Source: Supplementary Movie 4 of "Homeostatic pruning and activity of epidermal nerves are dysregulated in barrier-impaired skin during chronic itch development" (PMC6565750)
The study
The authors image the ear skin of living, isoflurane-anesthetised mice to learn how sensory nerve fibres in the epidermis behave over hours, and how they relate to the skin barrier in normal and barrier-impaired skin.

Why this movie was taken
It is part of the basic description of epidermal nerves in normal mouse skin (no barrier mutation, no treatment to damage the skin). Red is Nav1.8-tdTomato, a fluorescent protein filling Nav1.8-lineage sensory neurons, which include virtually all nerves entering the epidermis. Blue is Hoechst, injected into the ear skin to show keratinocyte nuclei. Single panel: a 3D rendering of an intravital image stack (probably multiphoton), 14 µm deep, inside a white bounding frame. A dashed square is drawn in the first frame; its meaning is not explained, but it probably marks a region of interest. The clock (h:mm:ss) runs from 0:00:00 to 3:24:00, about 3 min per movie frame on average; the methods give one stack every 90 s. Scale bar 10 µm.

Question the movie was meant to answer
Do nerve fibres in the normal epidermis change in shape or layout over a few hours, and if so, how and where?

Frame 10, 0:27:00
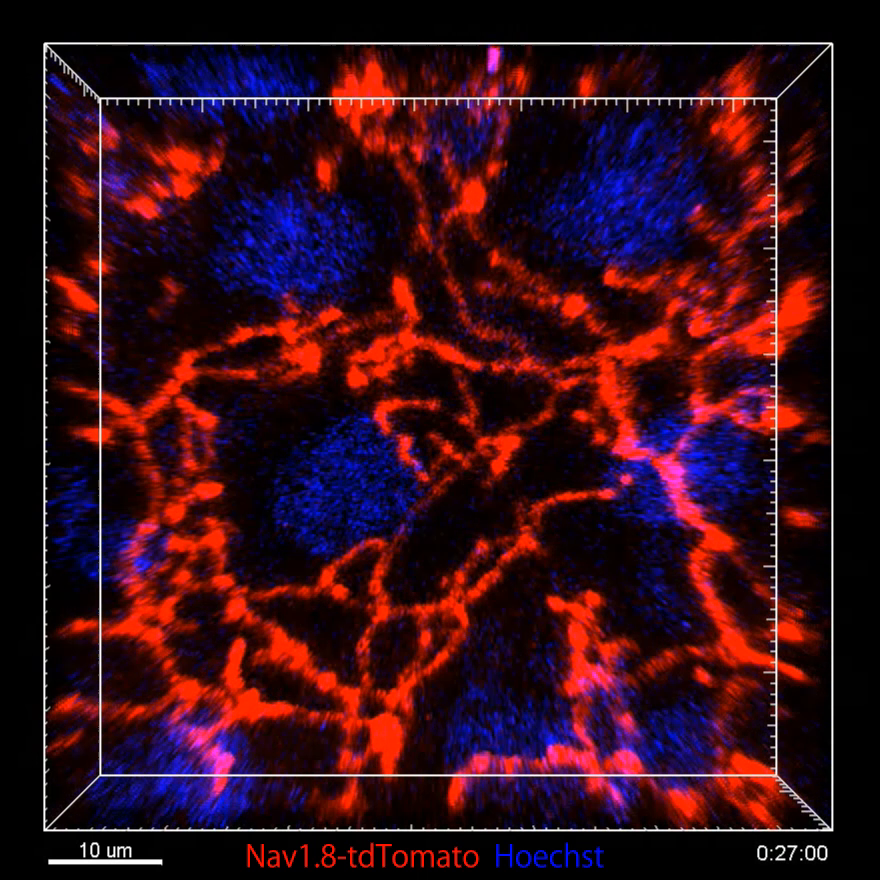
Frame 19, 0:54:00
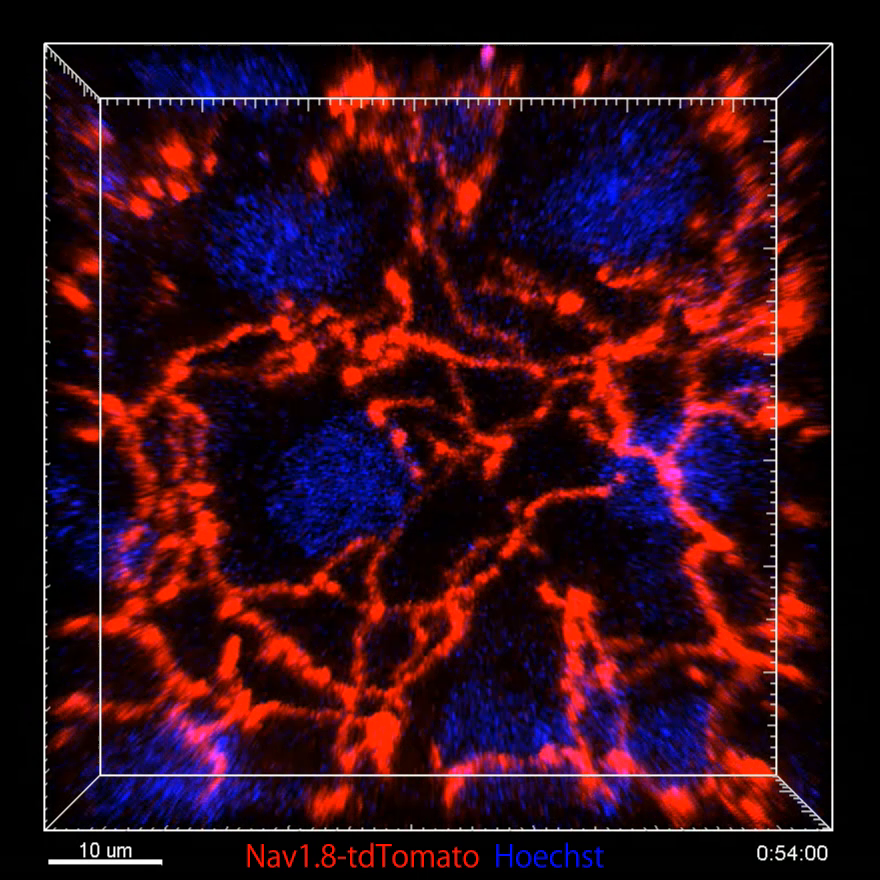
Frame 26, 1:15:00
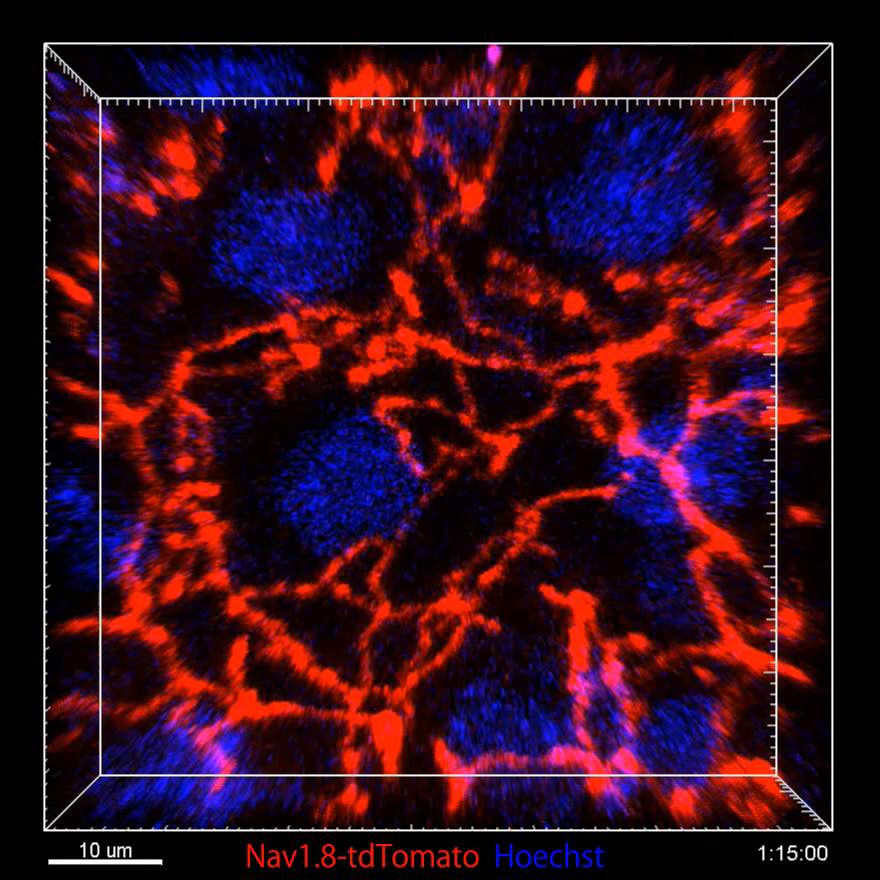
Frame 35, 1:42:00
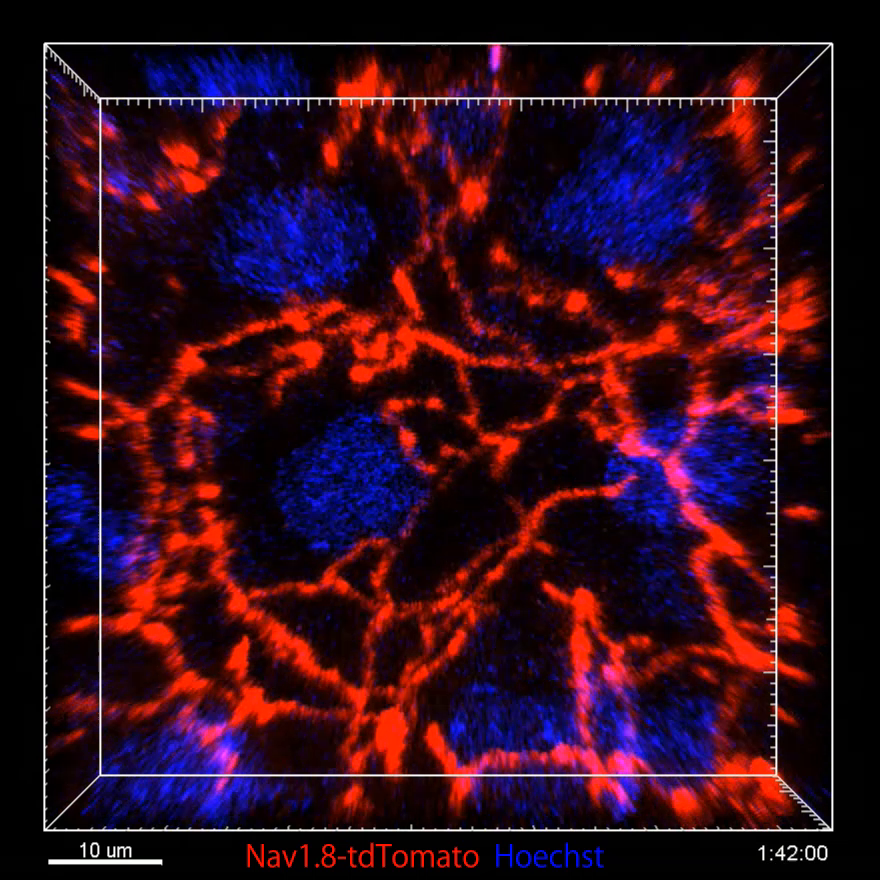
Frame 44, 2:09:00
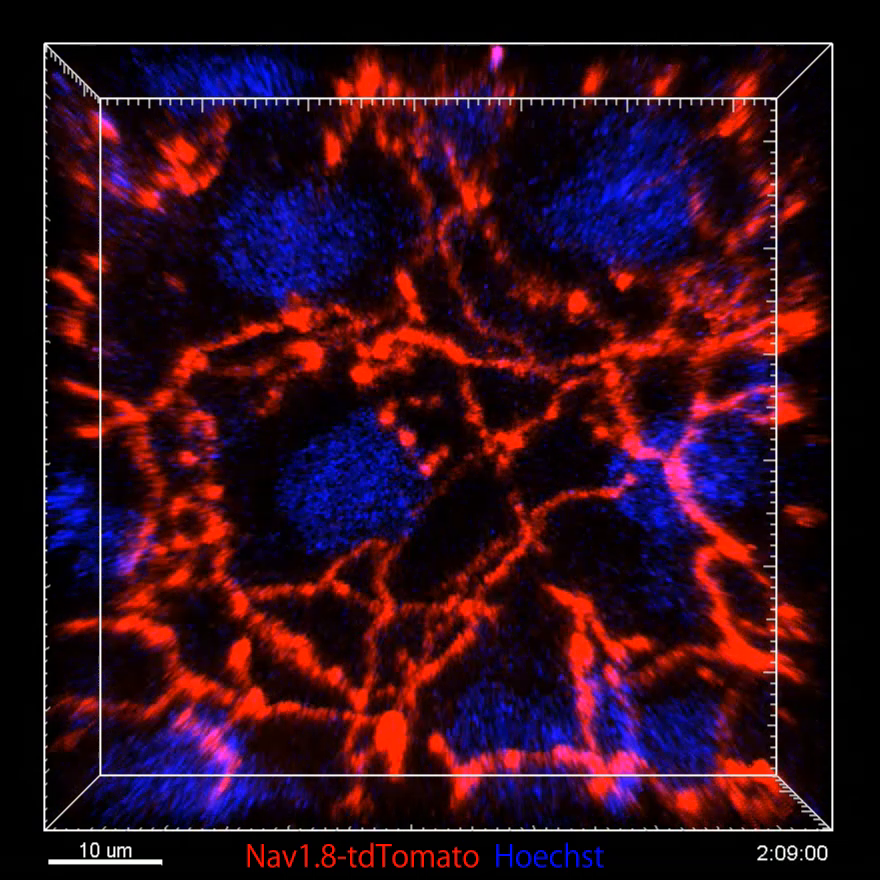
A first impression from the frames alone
The branch refills after losing its upper attachment, then breaks up only as the lower link fades. Seen: the descending arm is beaded at about 0:54, continuous at 1:12-1:15 and beaded again at 1:42. Its upper junction stays open from about 1:39, yet the arm is nearly continuous once more at 1:54. The lower link fades between about 1:51 and 2:00, and from 2:00 the arm is separate beads that never refill. Inference: the lower link was probably the working supply route, so recovery ends when the last route is lost and not at the first detachment. This would be a reversible pearled state followed by a supply-dependent commitment point. The interval between beaded states also seems to shorten before failure, but one branch cannot establish that trend.

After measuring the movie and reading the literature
Nearly severed nerve twig evens out before fragmenting
In one movie of normal mouse ear skin, one small nerve branch became uneven and even again, the last time minutes after its second visible connection had mostly faded, and then broke into beads; why it evened out was not tested.

What the claim needs and does not have: proof that the branch was physically cut, a direct measure of flow, and more branches filmed at 3 min or faster. None could be obtained from these files. The evidence is one branch, one movie and, for the last refill, one frame.

Fine nerve endings in the outer skin are constantly trimmed. The first reader proposed that one branch lost its upper attachment, refilled through its lower one, and broke into beads only when that supply faded.

Most of what was seen is there. The branch is uneven at 0:54, continuous at 1:12-1:15, uneven at 1:42, continuous at 1:54 and broken from 2:00, with the upper junction open from about 1:39. Two corrections matter. The early uneven states are thin stretches, not breaks, and only one of three branch segments clearly exceeds six neighbouring fibres in its swings. And most of the lower-link signal is lost earlier than reported, at 1:48-1:51 (120 to 52), with a slower tail of 39, 38 and 29 to 2:00.

The arm therefore fills at 1:54, after the main loss of the link. The arm gained 32 units, the hook lost 21, and the whole branch gained 6, within its noise. Earlier, the link was bright while the arm was thin. This favours contents moving within the piece over new supply.

Several measurements point the other way. The link remained about four times its final level at 1:54, so a thin tether may have persisted. Whole-branch signal crept up from 327 to 345 over 1:45-1:54. A neighbouring fibre brightened over the same frames, and another showed a step almost as large at another time. Movement of the hook into the arm mask could explain part of the gain.

Other movies share only the last step: beading and fragmentation in 3 of 5 opened. Refilling was seen in 0 of 5, with imaging too sparse to judge. In Movie 9, from barrier-impaired Spade skin, a fibre the paper calls an offcut is smooth at three time points and beaded at the next.

The source reports this branch's fragmentation in Fig. 3d, which omits 111-117 min, and the passages read do not mention refilling. The nearest opened paper describes swellings and constrictions that come and go in zebrafish skin axons; a delay before rapid beading after cutting is also known.

Conclusion: reversible unevenness, then fragmentation, of a known kind. The supply-dependent commitment point is not supported, though not excluded. Evening out after detachment is a weak lead; the original 90 s stacks for 1:45-2:00 would be the first test.

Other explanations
1. Lower link as supply route (the reader's reading; about 15%). For: a residual link signal persists to about 2:00, when the arm breaks, and branch total creeps up before 1:54. Against: the refill follows the main loss of the link; link brightness does not track arm continuity at 0:54 or 1:12-1:15; the whole-branch gain (6) is much smaller than the arm gain (32).

2. Rendering, projection or sampling variation (about 25% for the 1:54 refill, about 35% for the earlier modulation). For: overlapping swings in controls, a 3.2 SD step in one control, and a control that brightens over 1:48-1:54. Against: neighbours are registered to within 0.5 px, two other controls do not brighten, and the hook changes shape.

3. A shared upstream cause (calcium, tension, new tight junction) loosens links and beads the branch (about 10% as an alternative; compatible with the best explanation). For: the paper links pruning to new junctions and local calcium rises, and Movie 12 shows a local GCaMP rise in frames at about 0:58-1:28. Against or untested: neither signal is labelled in Movie 4.

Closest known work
Nearest opened: PMC12114523, live zebrafish touch-sensory axons. Same: swellings appear and vanish, and constriction points come and go, sometimes repeatedly, over minutes. Differs: embryonic fish, not followed into pruning or loss of attachments. What is left as new: one such evening-out event in mouse epidermis, after most of the visible link signal is gone and shortly before fragmentation.

- PMC6565750 (source; passages and Fig. 3 opened). Same: this branch and its fragmentation. Differs: no refilling or order of link loss described.
- PMC3780720 (opened): cut zebrafish lateral-line axons stay intact for a lag of about 3 h, then bead and fragment quickly. Differs: laser cut, no refilling in the passages read.
- PMC7886671 (review, opened): varicosities can form fast and partly reverse. Differs: mainly central axons, mechanical or inflammatory trigger.
- PMC11706780 (search abstract only): membrane mechanics set pearled shape in central unmyelinated axons.
- PMC2976282: could not be read.

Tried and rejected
- Drift, repeated frames and global dimming: no repeated frames, slow drift corrected, mean red falls about 16% over the whole movie.
- Fixed-path kymograph: beads shift off the path, so moving-path and bottleneck measures were added.
- Early dips as true breaks: not supported.
- Link dimming before each uneven state: not found at 0:54 or 1:12-1:15.
- Shortening intervals: too few episodes.
- Movie 9 lower-left fibre as a replicate: weakest point 86, 127, 76 at three successive images, then path tracing failed; not counted.
- Earlier statement that the Movie 9 offcut stays smooth for six frames: corrected to three distinct time points (0:00-0:20), since decoded frames come in near-identical pairs.
- Earlier statement that the lower link drops in one step only: corrected, there is a slower tail.

